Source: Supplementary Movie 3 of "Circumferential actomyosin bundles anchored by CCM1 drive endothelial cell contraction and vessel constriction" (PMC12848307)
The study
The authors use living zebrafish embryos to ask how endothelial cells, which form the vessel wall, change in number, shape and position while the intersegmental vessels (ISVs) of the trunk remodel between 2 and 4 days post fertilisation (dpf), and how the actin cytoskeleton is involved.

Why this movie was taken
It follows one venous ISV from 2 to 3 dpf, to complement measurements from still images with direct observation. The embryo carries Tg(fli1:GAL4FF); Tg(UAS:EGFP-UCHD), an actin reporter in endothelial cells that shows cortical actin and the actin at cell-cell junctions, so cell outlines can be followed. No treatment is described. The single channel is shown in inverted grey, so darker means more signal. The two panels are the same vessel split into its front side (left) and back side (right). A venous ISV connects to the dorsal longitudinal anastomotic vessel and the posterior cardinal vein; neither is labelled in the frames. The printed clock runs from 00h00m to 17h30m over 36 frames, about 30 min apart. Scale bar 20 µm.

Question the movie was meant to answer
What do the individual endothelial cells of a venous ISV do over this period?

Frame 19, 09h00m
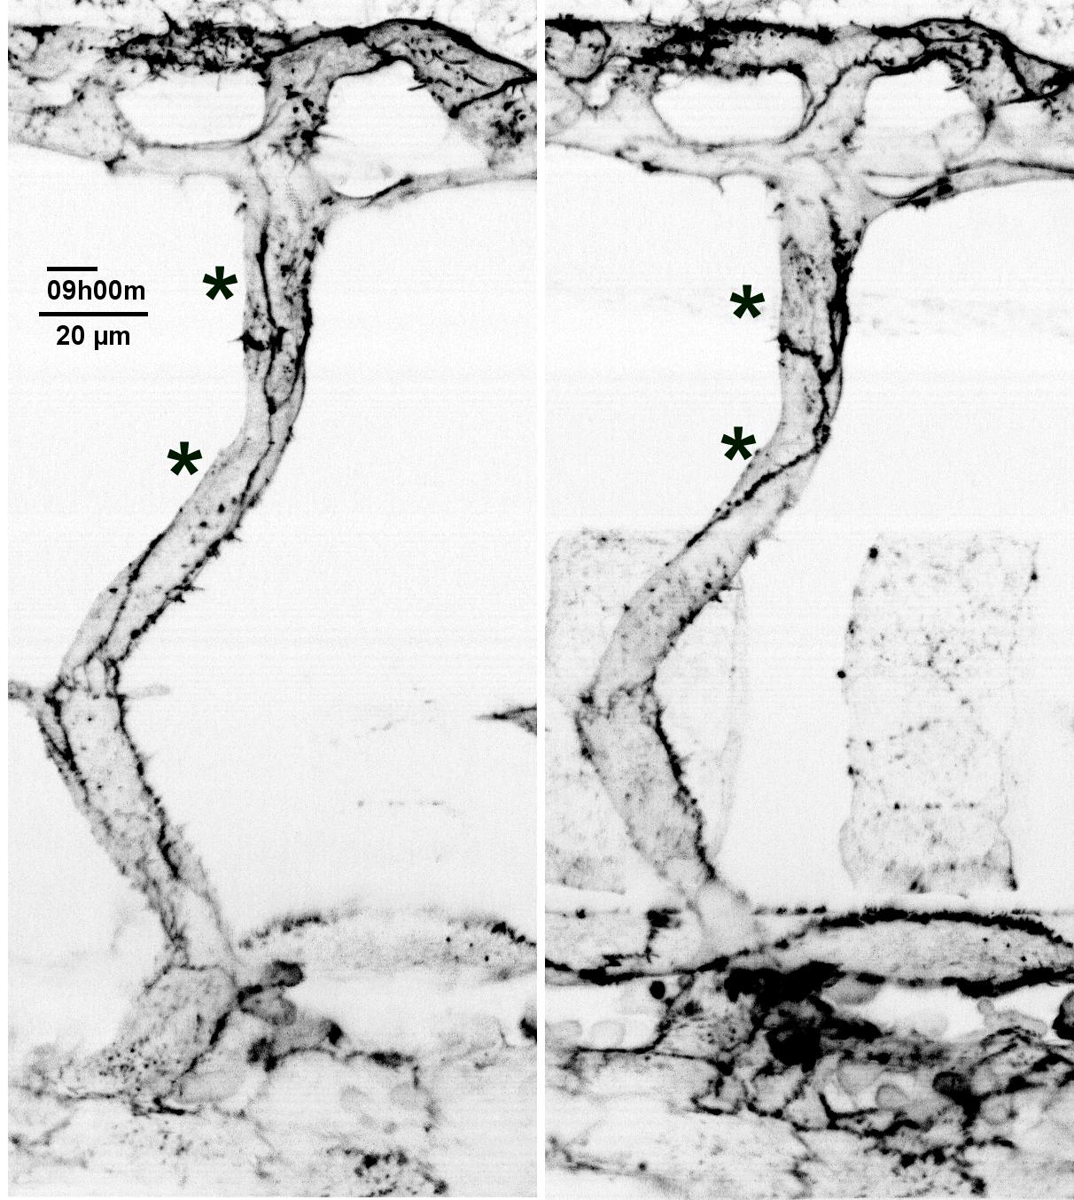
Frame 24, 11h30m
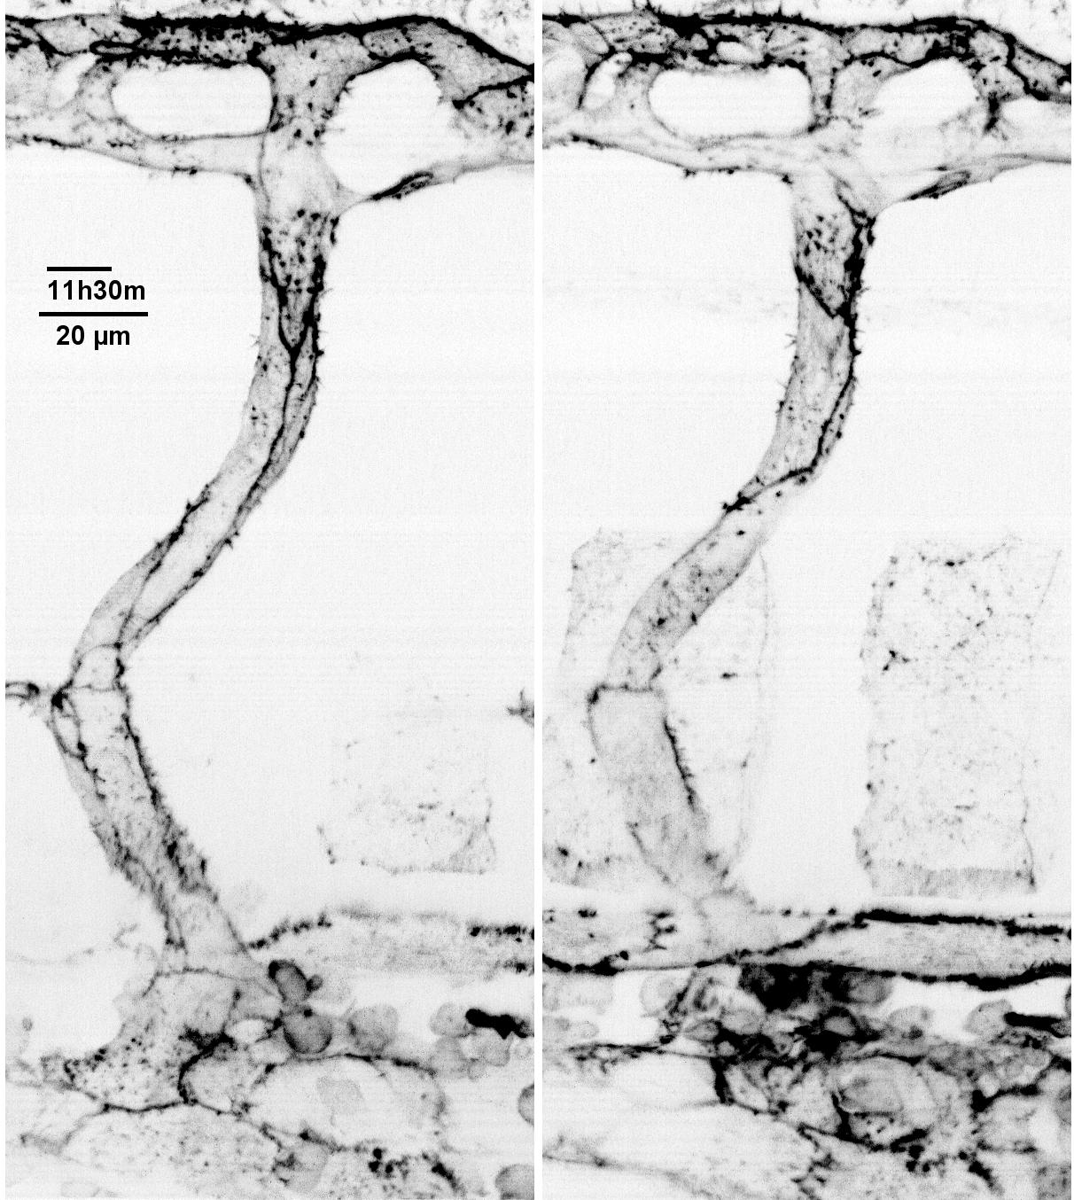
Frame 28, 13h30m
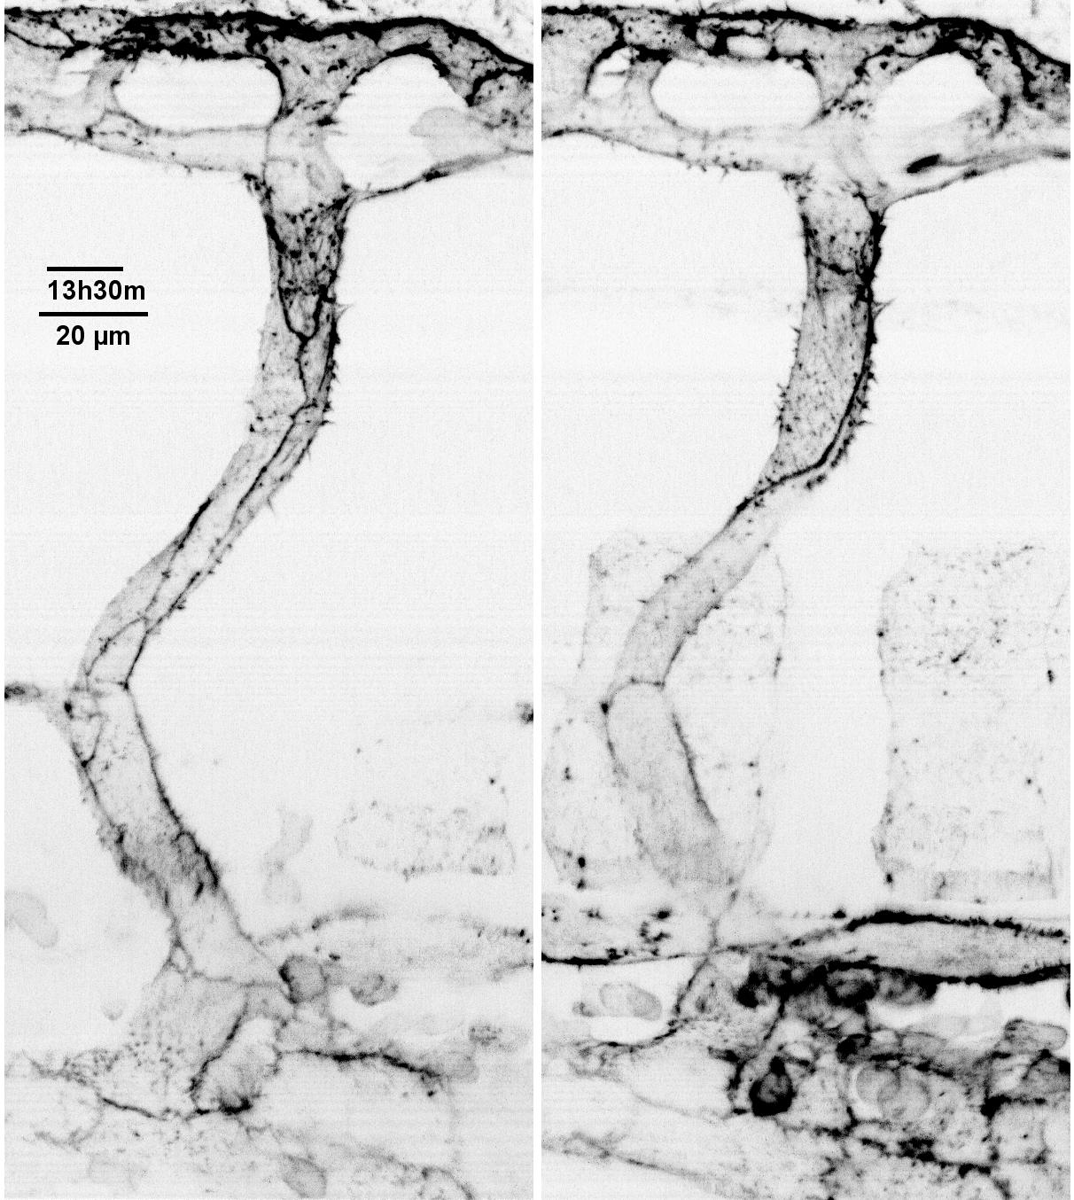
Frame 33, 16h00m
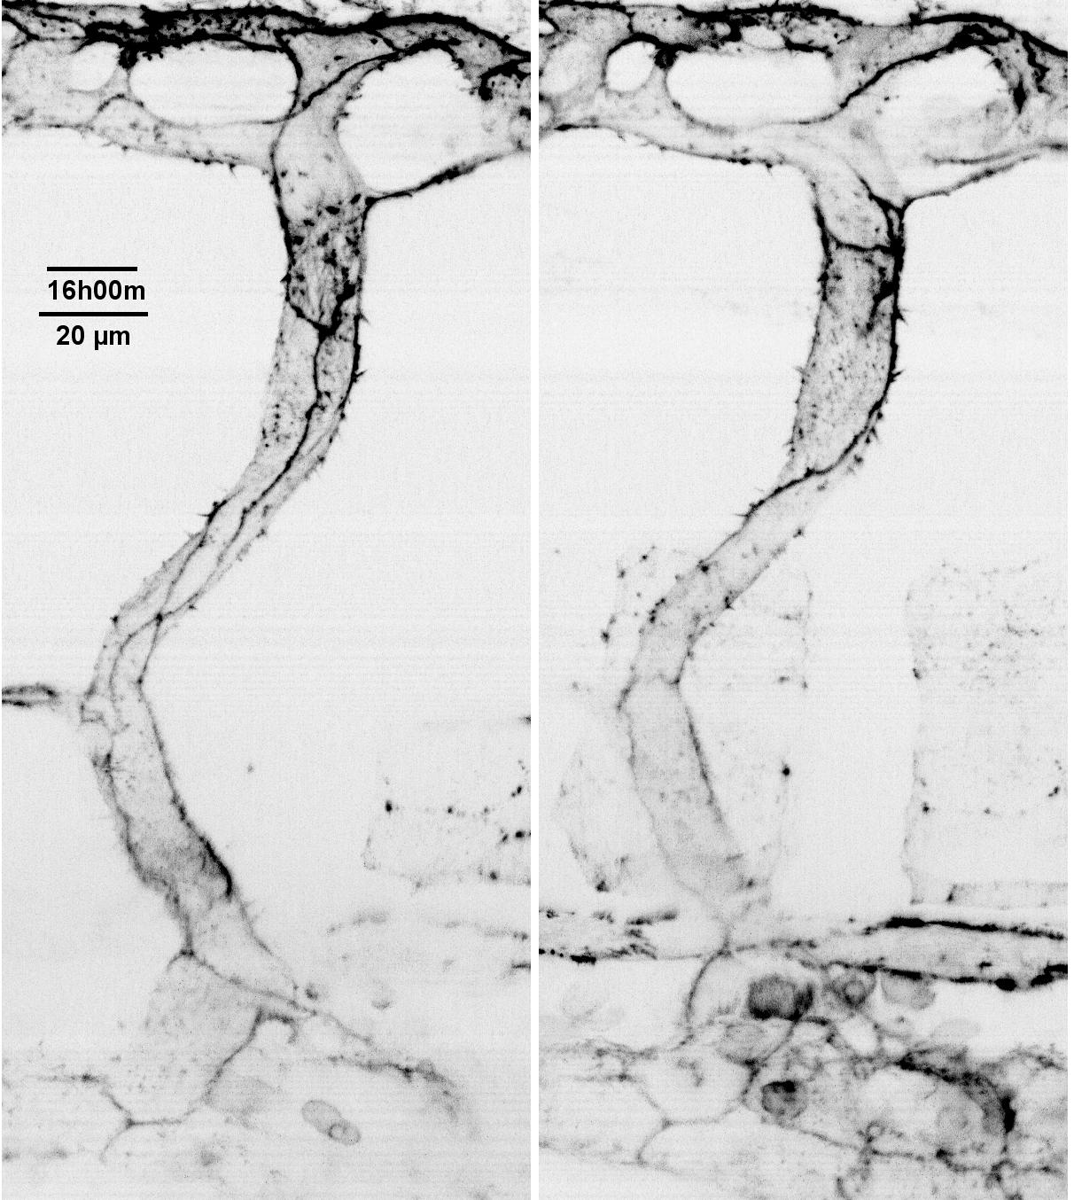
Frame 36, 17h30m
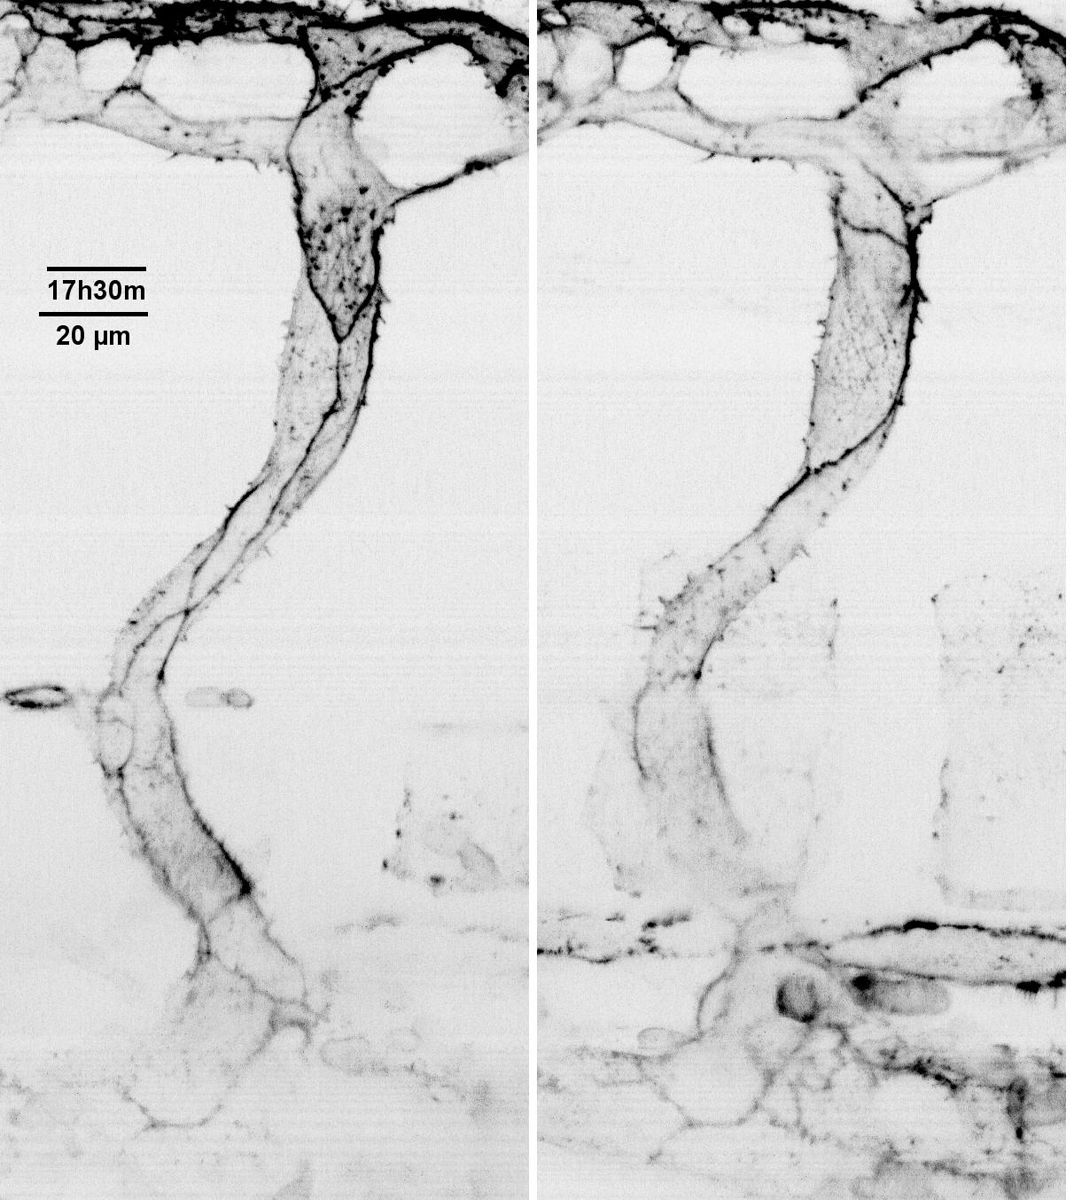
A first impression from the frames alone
The ventral daughter stretches from a nearly fixed rear instead of migrating as a unit. Its upper border climbs far up the back wall, while from about 11h30m its oblique lower border at the bend hardly moves. The crosswise border at the myoseptum also stays put from 10h00m. Dorsal displacement is therefore concentrated above the bend. Inference: the cell elongates or spreads into wall vacated by its sister, perhaps with adhesion or tension holding the bend. Simple conveyor-like migration of all venous ISV cells would also move the lower borders.

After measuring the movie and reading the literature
Vein cell spreads upward, trailing a slower tail
In one vein-wall cell followed after it was born by division in a zebrafish embryo, the top edge advanced about 23 µm into wall its sister was leaving, one side edge stayed put, and the true lower tip on the opposite wall followed only about 7 µm.

The tests that would settle this finding cannot be run: there is no nuclear marker, no ablation and only one cell (n = 1). The one other long venous movie does not repeat it (0 of 1), because there the sister stays in the vessel.

The movie follows a venous intersegmental vessel after a cell divides at 07h00m. The first reader said the ventral daughter stretches upward from a nearly fixed rear. I measured along the vessel from the crosswise border at the myoseptum. The neck stayed 98-101 µm away, so local stretch does not explain the result.

The described movements are there. On the back wall the border between the sisters climbs from 69 µm at 08h30m to 91 µm at 17h30m. The oblique border at the bend stays near 39 µm by hand; a noisier automatic trace keeps it within 41.5-47 µm with a slight dorsal drift.

The interpretation needs correcting. The oblique border is a side seam, not the rear. On the front wall the same cell runs on below the bend as a tapering tail, and the authors draw it so in Fig. 3c. Its tip does move: 7 µm at 08h30m, 9 at 11h30m, 15 at 15h30m, then it stops. From 11h30m the top gains 9.6 µm and the tip 5.4 µm, a difference that disappears if my reading error is 2.5 µm. Most lengthening, 61 to 72 µm, comes before 10h30m.

Over the full nine hours the cell does not move as a unit: top and tip speeds differ even with that larger error, and projected area rises from about 630 to 1020 µm², nearly all on the back wall the sister vacates. Flat projections and a hand-chosen front/back cut limit the area figure. Because the upper border is the junction with the sister, her departure and this spreading are one event. Whether the cell is pulled, pushed or spreading, or the seam is pinned, is untested.

The source paper traces these cells, says vein cells shrink and migrate dorsally, and reports division with exchange in 82% of such vessels. It reports smaller, shorter cells by 3 dpf; one cell recovering after division does not contradict a population average. I found no measurement of its unequal borders. Upstream migration in venous vessels (PMC6294260) and front-led junction elongation (PMC6119192) are known. What remains is one measured case of a known kind.

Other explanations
1. Lead-then-trail migration (front extends first, rear catches up): about 18%. For: top fastest in frames 17-23 (5.7 µm/h), tip retracts in frames 22-28, and both ends move after 11h30m. Against: the tip stops by frame 32 and the cell does not shorten again before the movie ends. Overlaps with the best explanation.
2. Whole-cell translation: about 8%. For: from frame 24 equal motion of both ends is not excluded at 2.5 µm error. Against: over frames 18-36 the slopes differ and the area rises.
3. Rotation round the tube or a shifted front/back cut (the splitting plane is chosen by hand, Supp. Fig. 2) inflating back-wall area: about 5% as main cause. Against: front area does not fall, and border positions along the vessel do not depend on it.
4. Local tissue stretch or drift: about 2% (neck-to-myoseptum constant).
5. Junction mis-identity: about 2% (continuous over frames seen; authors' tracing agrees).
Pulled, pushed or spreading: not separable here.

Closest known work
NEAREST: PMC6294260 (opened by keyword): venous flow drives endothelial cells against flow up venous ISVs into the DLAV, some dividing meanwhile. Same dorsal displacement; no daughter outline kinetics in the passages read.
PMC12848307 (source, opened): same cells traced; no per-cell border or growth measurement found.
PMC6119192 (opened by keyword): junction-based lamellipodia at the front of elongating junctions act as a ratchet for cells moving over each other; mostly DLAV anastomosis. Same kind of front-led elongation; not post-mitotic vISV cells.
PMC10214536 (opened by keyword): focal adhesions and actin needed for EC elongation and junction linearisation.
PMC4610218 (opened by keyword): EC division in multicellular tubes and how the new junction forms; not later spreading in the passages read.
PMC6240100 (opened by keyword): rearrangement needs limited actomyosin contractility.
PMC5738342 (abstract only): polarised elongation and leading-edge JAIL.
LEFT AS NEW: only the measurement, in one cell, of unequal border motion and growth after division.

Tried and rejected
Automatic centreline followed junctions, not the lumen; replaced by a hand-drawn one. Phase correlation on muscle and ventral regions was unstable. Automatic border tracking in Movie 4 failed in frames 6-10. Area of daughter #2 in Movie 4 was not measured. Nuclear position, ablation and pull-versus-push cannot be tested in this single-channel movie.

